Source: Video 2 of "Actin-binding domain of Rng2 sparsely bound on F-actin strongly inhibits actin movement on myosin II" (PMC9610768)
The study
Rng2 is an IQGAP protein of the contractile ring of Schizosaccharomyces pombe. The authors take its actin-binding calponin-homology domain (Rng2CHD, 181 residues) and test in vitro, with purified proteins, whether it affects actin filaments and their interaction with myosin motors.

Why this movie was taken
It is an in vitro motility assay; there are no cells. Rabbit skeletal muscle actin filaments, stabilised and labelled with rhodamine phalloidin (white on black), lie on a nitrocellulose-coated glass surface carrying heavy meromyosin (HMM, a motor fragment) of rabbit skeletal muscle myosin II. The myosin and Rng2CHD are not labelled. Buffer contains 1 mM ATP and 25 mM KCl. Three separate fields play side by side, labelled "Sk HMM" plus the Rng2CHD concentration: 0 nM (left), 50 nM (middle), 200 nM (right). Fluorescence microscopy, 100x objective; playing speed is real time (1x). No clock is printed; the exact frame interval of this file is not certain. Scale bars 10 µm.

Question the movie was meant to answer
How do actin filaments behave on muscle HMM without Rng2CHD and at two concentrations of it?

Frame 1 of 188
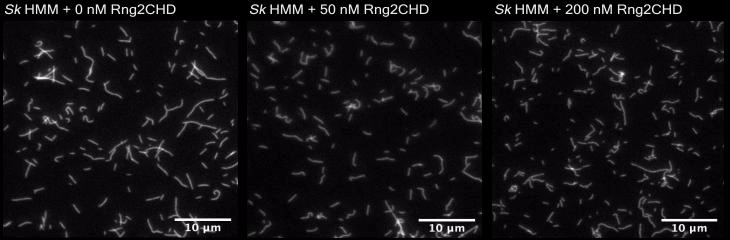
The system is a muscle contractile interaction reduced to two working proteins, actin filaments and a bed of myosin II HMM, plus a third protein under test. HMM is fixed to the surface, so its heads act on filaments from below: each head binds actin, swings as it releases phosphate and ADP, then lets go when it binds new ATP. Many heads cycling out of step normally slide a filament along its axis, pointed end leading, at several µm per second in comparable assays with ample ATP. Phalloidin keeps the filaments from depolymerising, so changes in movement should reflect the motor interaction rather than actin turnover. The experiment asks whether Rng2CHD, by binding actin, alters that sliding.

At this moment all three fields hold mostly separate filaments, about one to several µm long, lying flat in one plane, so HMM is probably retaining them at every concentration. The 50 nM field is slightly out of focus, which limits what its finest bends can tell us. Some control filaments form tight hooks and hairpins, far sharper than thermal bending of stiff actin would readily give, which suggests motor forces or local snagging. Brighter crossings and clumps occur even without Rng2CHD, and 200 nM shows no wholesale bundling. One frame cannot show which filaments are sliding; the following frames must.

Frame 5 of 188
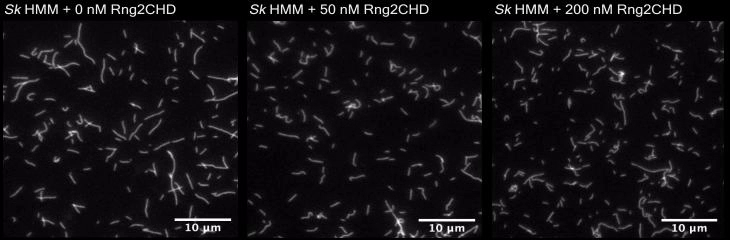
Without Rng2CHD, HMM is driving actin hard. Across the control field most filaments slide lengthwise at close to 1 µm per frame, and one long filament snakes roughly 3 µm, its tail following the bend its front had already passed through. That path-following is the mark of many heads pushing along the axis, since drift or flow would carry filaments sideways together. Neighbours travel in different directions, as expected when polarity sets each course. Hooked filaments change shape as they go, supporting motor forces as the cause of the bends, and the bright clusters splay apart and re-form, so they are mostly transient crossings. A scattering of short filaments does not move at all, so some are caught even without Rng2CHD.

With Rng2CHD, 50 nM is already enough to hold most filaments in place, and the apparent sharpening of that field is focus returning. About one filament in eight nevertheless advances a few tenths of a µm along its own axis, with almost no sideways shift, so HMM still propels some of them, several times more slowly than in the control. At 200 nM the pattern scarcely changes. Filaments at both doses stay flat without visible wobble, so they are attached along their length. Rng2CHD may alter actin so that bound heads cannot drive sliding well, or it may tether filaments to the surface; this movie cannot separate these.

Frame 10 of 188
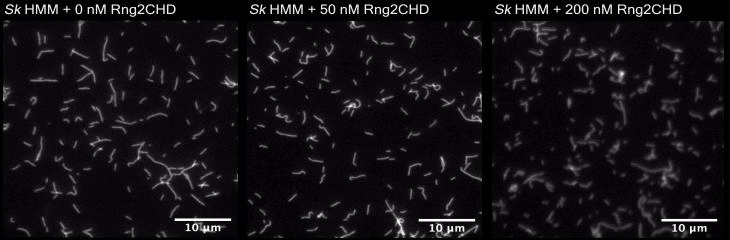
HMM keeps propelling the control filaments at an undiminished rate. One long filament enters from the field's edge, advances about 1 µm per frame and straightens as it goes, probably because its trailing part catches up with its front and relieves the buckles. A short hooked filament instead turns almost on the spot, its opening swinging round until it nearly closes into a ring. Heads are still pushing it along its axis, but its curved shape keeps steering it in a circle, so sliding need not carry a filament far. Elsewhere, filaments meet in a branched, net-like array after moving in from separate paths. These are probably crossings, since the control contains no added crosslinker.

At 50 nM most filaments keep their places and bends, but about one in six shifts a few tenths of a µm along its axis while control filaments travel about 5 µm. Residual sliding is therefore real at this dose, though more than tenfold slower. The 200 nM arrangement persists. Its blurring is focus drift, not filament disassembly or release, though it now limits detection of fine movement there.

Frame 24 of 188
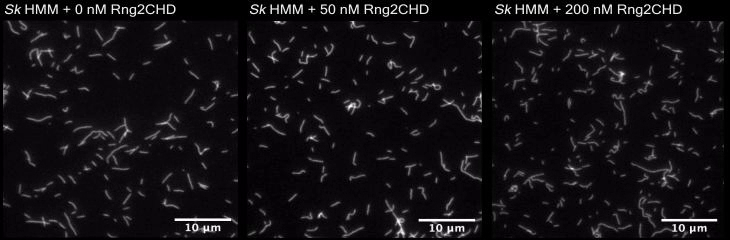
Without Rng2CHD, HMM keeps reshuffling the actin population, and the branched array seen earlier proves temporary. Its members slide into a long overlapping line, then spread into separate filaments and small crossings. This supports the earlier reading of crossings rather than stable crosslinks, although motor forces may also have broken some long filaments; individual identities cannot be followed well enough to tell. An almost empty patch opens as filaments slide out faster than others enter, probably by chance, since headings remain mixed. A curled filament appears to circle nearly in place for several frames, after which an open, S-shaped filament lies there, so curling need not be permanent.

At 50 nM roughly a quarter of the filaments, inside the field as well as at its edge, slide forward along their own axes. Most cover a few tenths of a µm, but a few, including a long one that extends toward a neighbouring crossing, cover one to two µm; control filaments cover such distances in one or two frames. The remaining majority keep position and bends. HMM therefore still drives actin at this dose, but slowly and on only some filaments at a time. At 200 nM, focus has returned and shows the same arrangement, confirming that the blur hid no large release or rearrangement.

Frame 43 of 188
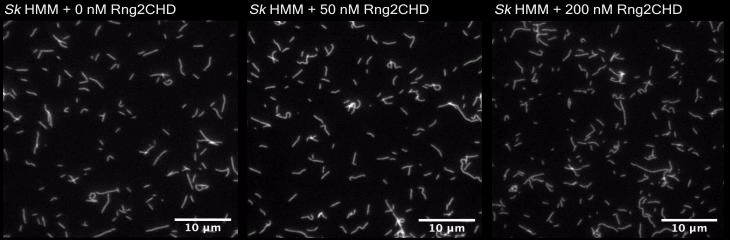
HMM has again redistributed most of the control population. The earlier gap has partly refilled and the dense central group has dispersed, as expected if filaments meet by chance rather than through lasting links. Loops and hooks keep appearing among straight filaments, and one curl stays in nearly the same place late in the interval, probably circling. About one control filament in five, however, holds its position and orientation throughout while others pass. Nearly all of these are short and straight, and they are probably caught by inactive HMM heads or directly by the surface. Immobility alone is therefore not evidence of Rng2CHD; the slowing of the filaments that do move is.

At 50 nM about a quarter of the filaments have slid measurably along their axes, some short ones by 1–3 µm, while most stay fixed. Long ones near the field's edge also have visibly altered, more kinked contours. Some heads may push one segment against another that is held, so the filament buckles instead of travelling. At 200 nM I see no comparable change, so inhibition is stronger at the higher dose.

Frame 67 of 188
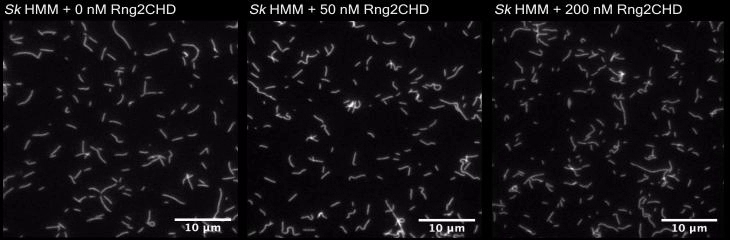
HMM goes on sliding most control filaments, and the population has reshuffled again, with crossings, hooks and loops forming and dissolving within a few frames. The stalled minority, still about a fifth of the filaments, keeps the same positions and orientations while others stream past. A wavy filament also arrives near the lower margin and goes no further: a straight stretch about 2 µm long stays fixed while its other end coils, first to one side and then to the other, so heads keep pushing a filament that is held. Inactive HMM heads are a likely trap; in other motility assays, heads that ATP cannot release act as obstacles, and blocking them raises the fraction of moving filaments [PMC6494787].

At 50 nM most filaments stay fixed, but about a quarter slide along their axes, several by 1–4 µm. Near the lower margin a long filament comes to lie fully in view, turns at its leading end, and folds behind that point into a zigzag, as expected when its front is hindered and heads behind continue pushing. Rng2CHD at this dose therefore leaves working motor force on a substantial minority. At 200 nM the arrangement is unchanged, with no filament displaced more than about 0.2 µm, so nearly all filaments are held, unlike the control's fifth.

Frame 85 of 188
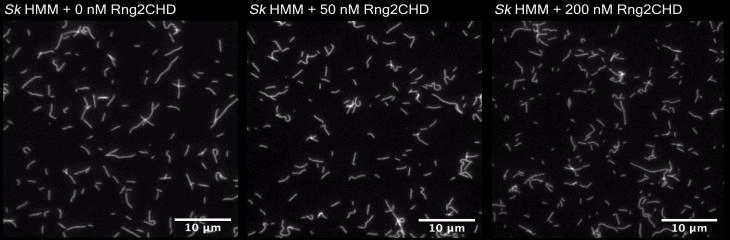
HMM keeps sliding control filaments without visible slowing. What appears to be one filament about 7 µm long crosses the field, first diagonal, then sharply bent, then nearly straight, advancing roughly 1 µm per frame as before. Its bends come and go while it travels, so a snag does not necessarily arrest it; enough active heads on a long filament can probably pull it free. A short, tightly curled filament instead stays in almost the same spot while its opening turns, probably circling or pivoting about a stuck point. Not every filament that stays put is therefore inactive.

At 50 nM most filaments remain fixed, but about a fifth slide along their axes, inside the field as well as near its margins, and the farthest travels about 2.5 µm. The zigzag seen earlier folds more tightly. Directed progress along the axis favours slow, hindered sliding over thermal wobble. At 200 nM the arrangement persists, yet a few filaments have advanced 0.1–0.25 µm along their own axes since focus returned, the first sign that HMM is not completely blocked there. The difference between doses is therefore one of degree.

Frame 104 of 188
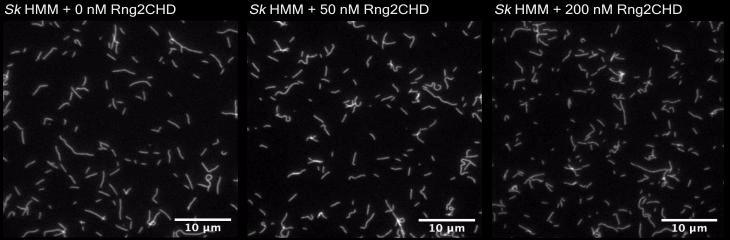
HMM keeps sliding control filaments fast enough to remake the field within a few frames. A dense knot of filaments gathers, then spreads apart as its members leave along separate paths. Nothing lasting joins them, so motor-driven traffic alone can mimic bundling for a moment. Longer filaments bend sharply and straighten again, as before.

At 50 nM most filaments are still held, but a long filament beside a small loop gives a clear view of the residual motor activity. It slides about 2 µm along its own axis, front and rear moving together, a distance control filaments cover in about two frames. The small loop itself begins to open. A forked group well inside the field changes overlap as one filament slides over a stationary one, and the folded filament near the lower margin begins to send one arm upward. Movement along the axis favours heads still pushing against a strong hindrance, whether from altered actin–HMM interaction or from tethering. At 200 nM the pattern looks the same, but some filaments have now accumulated 0.1–0.3 µm of axial advance, hundreds of times slower than the control.

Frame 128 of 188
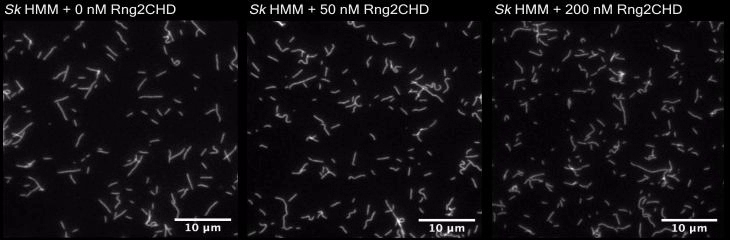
The clearest change is at 50 nM, where HMM pulls a folded filament straight. Near the lower margin, the filament that had crumpled into a zigzag sends its front upward and draws its own slack out after it, until it lies extended and about 6 µm long; its leading end then turns into a hook. The folds were therefore stored length waiting for the front to advance, not a permanent change in the filament. The long filament beside the small loop also shifts further along its axis while a neighbouring curl draws out into an S, and crossing groups inside the field spread apart. About a third of the filaments move measurably, up to 2–3 µm; the rest barely move. Uneven progress along a filament, with held stretches resisting pushed ones, would explain the persistent kinks.

Control filaments rearrange completely over the same interval, apart from the stalled minority. One coils into a spiral, then a tailed loop lies nearby, and the coil is gone a few frames later. A ring-like tangle near the upper margin lasts longer before opening, so crowding or snagging can delay traffic without permanent links.

At 200 nM the pattern looks unchanged by eye, although some filaments continue an axial creep that now reaches almost 0.4 µm. Graded inhibition is well supported within these fields, although each dose is represented by one field.

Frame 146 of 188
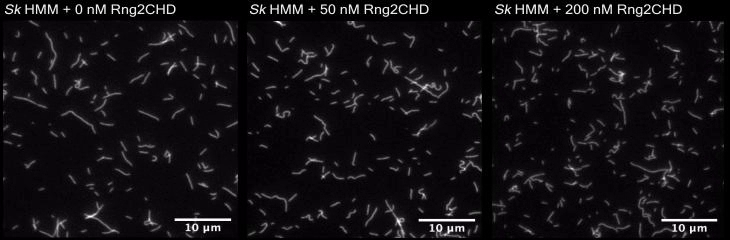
HMM shows at 50 nM that it can slide actin through a full bend, only slowly. Near the lower margin, the long hooked filament draws its upright arm into the corner as its other arm lengthens by roughly 3 µm. This is the path-following seen in the control, so motor force along the axis explains it better than drift or wobble. Control filaments cover that distance in about three frames, against eighteen here, and most other movers at this dose are slower still. Another group inside the field spreads into a chain, and a tangle tightens. Many short filaments barely move, but a minority of them creep too, so length does not decide which filaments advance. Longer filaments may still go farther because they engage enough heads to overcome local hindrance, though this is a guess.

In the control, one long filament enters, meets others at a branched crossing, then leaves over an apex that stays in place as its body slides through. The crossing therefore steers or delays it without locking it.

At 200 nM no comparable sliding appears; displacements built up over more than a hundred frames are still below half a µm, consistent with stronger but incomplete inhibition.

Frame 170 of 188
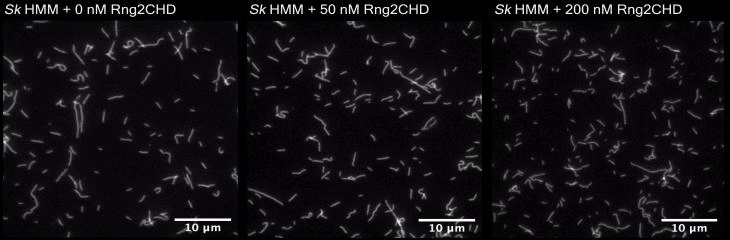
HMM completes at 50 nM what it had begun: the hooked filament near the lower margin draws the rest of its upright arm through the corner and ends almost straight. Its bend was therefore passable, and heads still deliver net sliding despite Rng2CHD. Several shapes that look like single loops here are pairs of filaments in slow motion. A heart-shaped outline opens as one filament slides off over a kinked neighbour that stays fixed, and two overlapping strands inside the field begin to separate side by side, briefly resembling a hairpin. A J-shaped filament that lay against the end of the long one slides away through its own bend. Crossing and passing thus continue as in the control, but over tens of frames instead of a few, while many short filaments barely move.

Control filaments again redistribute almost completely, opening a broad empty patch that partly refills. Two long parallel strands appear, either neighbours or one filament folded into a hairpin. At the lower margin the filament that snagged many frames ago is still held, its stem fixed and its loop turning, and passing filaments gather on it for a time.

At 200 nM even sharply bent filaments keep their shapes. About one in six has advanced 0.2–0.5 µm along its axis since early in the movie, so motor force persists but is too weak to reshape actin visibly.

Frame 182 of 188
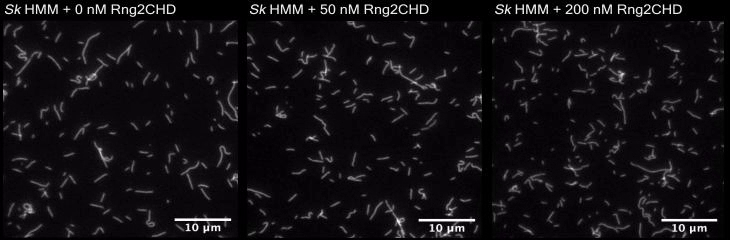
HMM keeps the control filaments sliding at full pace, and the two parallel strands turn out most likely to be separate neighbours: within a few frames one moves off while the other buckles and curls at its end. A short wavy filament beside them stays put throughout, but long filaments cross it and slide on, so a trapped filament does not block traffic. Near the lower margin, a wavy filament coils and remains in place, either snagged or circling. The nearby cluster sheds the filaments that had gathered on it, but the hooked one at its core stays held by the same fixed stem while its loop keeps changing side. Passing filaments were only delayed; the anchored one remains trapped.

At 50 nM, slow net sliding continues, with about three in ten filaments moving measurably. The formerly hooked filament shortens in view as it slides out across the field's edge. The J-shaped filament draws its short upright arm into its corner and is now nearly straight, another case of path-following through a bend. The two strands that resembled a hairpin have slid apart into separate filaments. Most short filaments still hold position.

At 200 nM, filaments keep their bends and shift too little over this interval to see, although the slow axial creep of a minority has persisted almost to the movie's end.

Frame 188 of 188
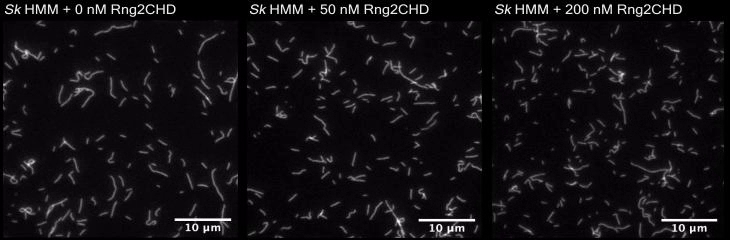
HMM is still propelling the control filaments at about 1 µm per frame as the movie ends, so neither ATP supply nor motor activity has visibly run down there. A looped filament in the central tangle uncoils into an open, wavy strand, while another slides in from below and joins a crossing whose members form an arch. The short wavy filament I called trapped still holds its place, but its bends change, so heads are probably pushing its free stretches against a stuck point. Another long filament runs into a new tangle near the side margin.

At 50 nM most filaments look fixed over these six frames, but about one in six still advances by 0.2–0.9 µm, so slow propulsion continues to the end. The J-shaped filament finishes straightening. At 200 nM nothing moves visibly in so short a time, yet compared with early frames about one filament in five has advanced 0.2–0.55 µm, each along its own axis and in different directions.

Overall, Rng2CHD leaves actin attached but slows its sliding, leaving about half the filaments in place at 50 nM and only a creep some three hundred times slower than the control at 200 nM. Whether it alters actin's interaction with HMM or tethers filaments remains unresolved here.

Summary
HMM heads bound to the surface hydrolyse ATP and push actin filaments along their axes. Without Rng2CHD, moving filaments slid about 0.96 µm per frame from the first frames to frame 188, following their own bends, looping, crossing and separating, with no visible run-down. About one control filament in five, nearly all short, stayed put for long stretches, and one that snagged near frame 57 was still held at the end.

At 50 nM Rng2CHD, slow axial sliding was present from the first frames. In each interval roughly a sixth to a third of the filaments advanced measurably, mostly at 0.03–0.1 µm per frame, ten to thirty times slower than the control; about half were still in place after 150 frames. One filament buckled into a zigzag (about frames 43–85), drew out straight (about 104–117), then slid through its own bend (about 128–170), roughly 3 µm in its fastest eighteen frames. At 200 nM, filaments kept their arrangement and bends, but from frame 19 to 188 about one in five advanced 0.2–0.55 µm along its axis, at most about 3 nm per frame. Filaments stayed on the surface at both doses, so the protein suppressed propulsion rather than attachment. Focus was poor in frames 1–5 at 50 nM and 8–10 at 200 nM. Times are frame numbers because the frame interval is uncertain.

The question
Without Rng2CHD, muscle HMM slides most filaments quickly and continuously. At 50 nM a minority slide at any time, and strongly slowed; at 200 nM only a creep roughly three hundred times slower than the control remains. The movie answers the behavioural question clearly: compare frames 1 and 24 for the control, 10 and 24 or 128 and 146 for 50 nM, and 19 and 188 for 200 nM. The grading between doses is large in these fields, but each dose has one field. The mechanism is not answered here. A companion control helps: with 200 nM Rng2CHD but no HMM, filaments did not land, whereas with HMM they landed and stayed at 75 mM KCl, at which none landed without Rng2CHD. This argues that attachment runs through HMM rather than through Rng2CHD linking actin to the surface, although the no-HMM test used more salt than this movie.

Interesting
1. At 50 nM, filaments of all lengths include movers: about a fifth to a quarter of those shorter than 3.5 µm shift in twenty frames. Longer objects shift more often, about 70%, though some of these are several filaments crossing. Long filaments may engage enough heads to overcome local hindrance, or Rng2CHD may occupy filaments unevenly. Moderate confidence in the pattern, low in the cause. Test: measure speed against length on isolated filaments, with labelled Rng2CHD.

2. At 200 nM, filaments lie flat without visible wobble yet creep forward, so they seem held at many points by something that still yields. Heads may stay bound longer or push weakly while others resist. High confidence in the holding and the creep, low in the cause. Test: repeat the no-HMM control at 25 mM KCl, and measure ATPase activity and single-head binding times.

3. At 50 nM, kinks persist for tens of frames, then some pull through or open. Propulsion and resistance may vary along one filament. A membrane-anchored Rng2 fragment bends actin into rings in other work [PMC8315802], but loops form here without Rng2CHD too, so they need no such explanation. Moderate confidence. Test: track marked points along filaments, varying HMM density and salt.

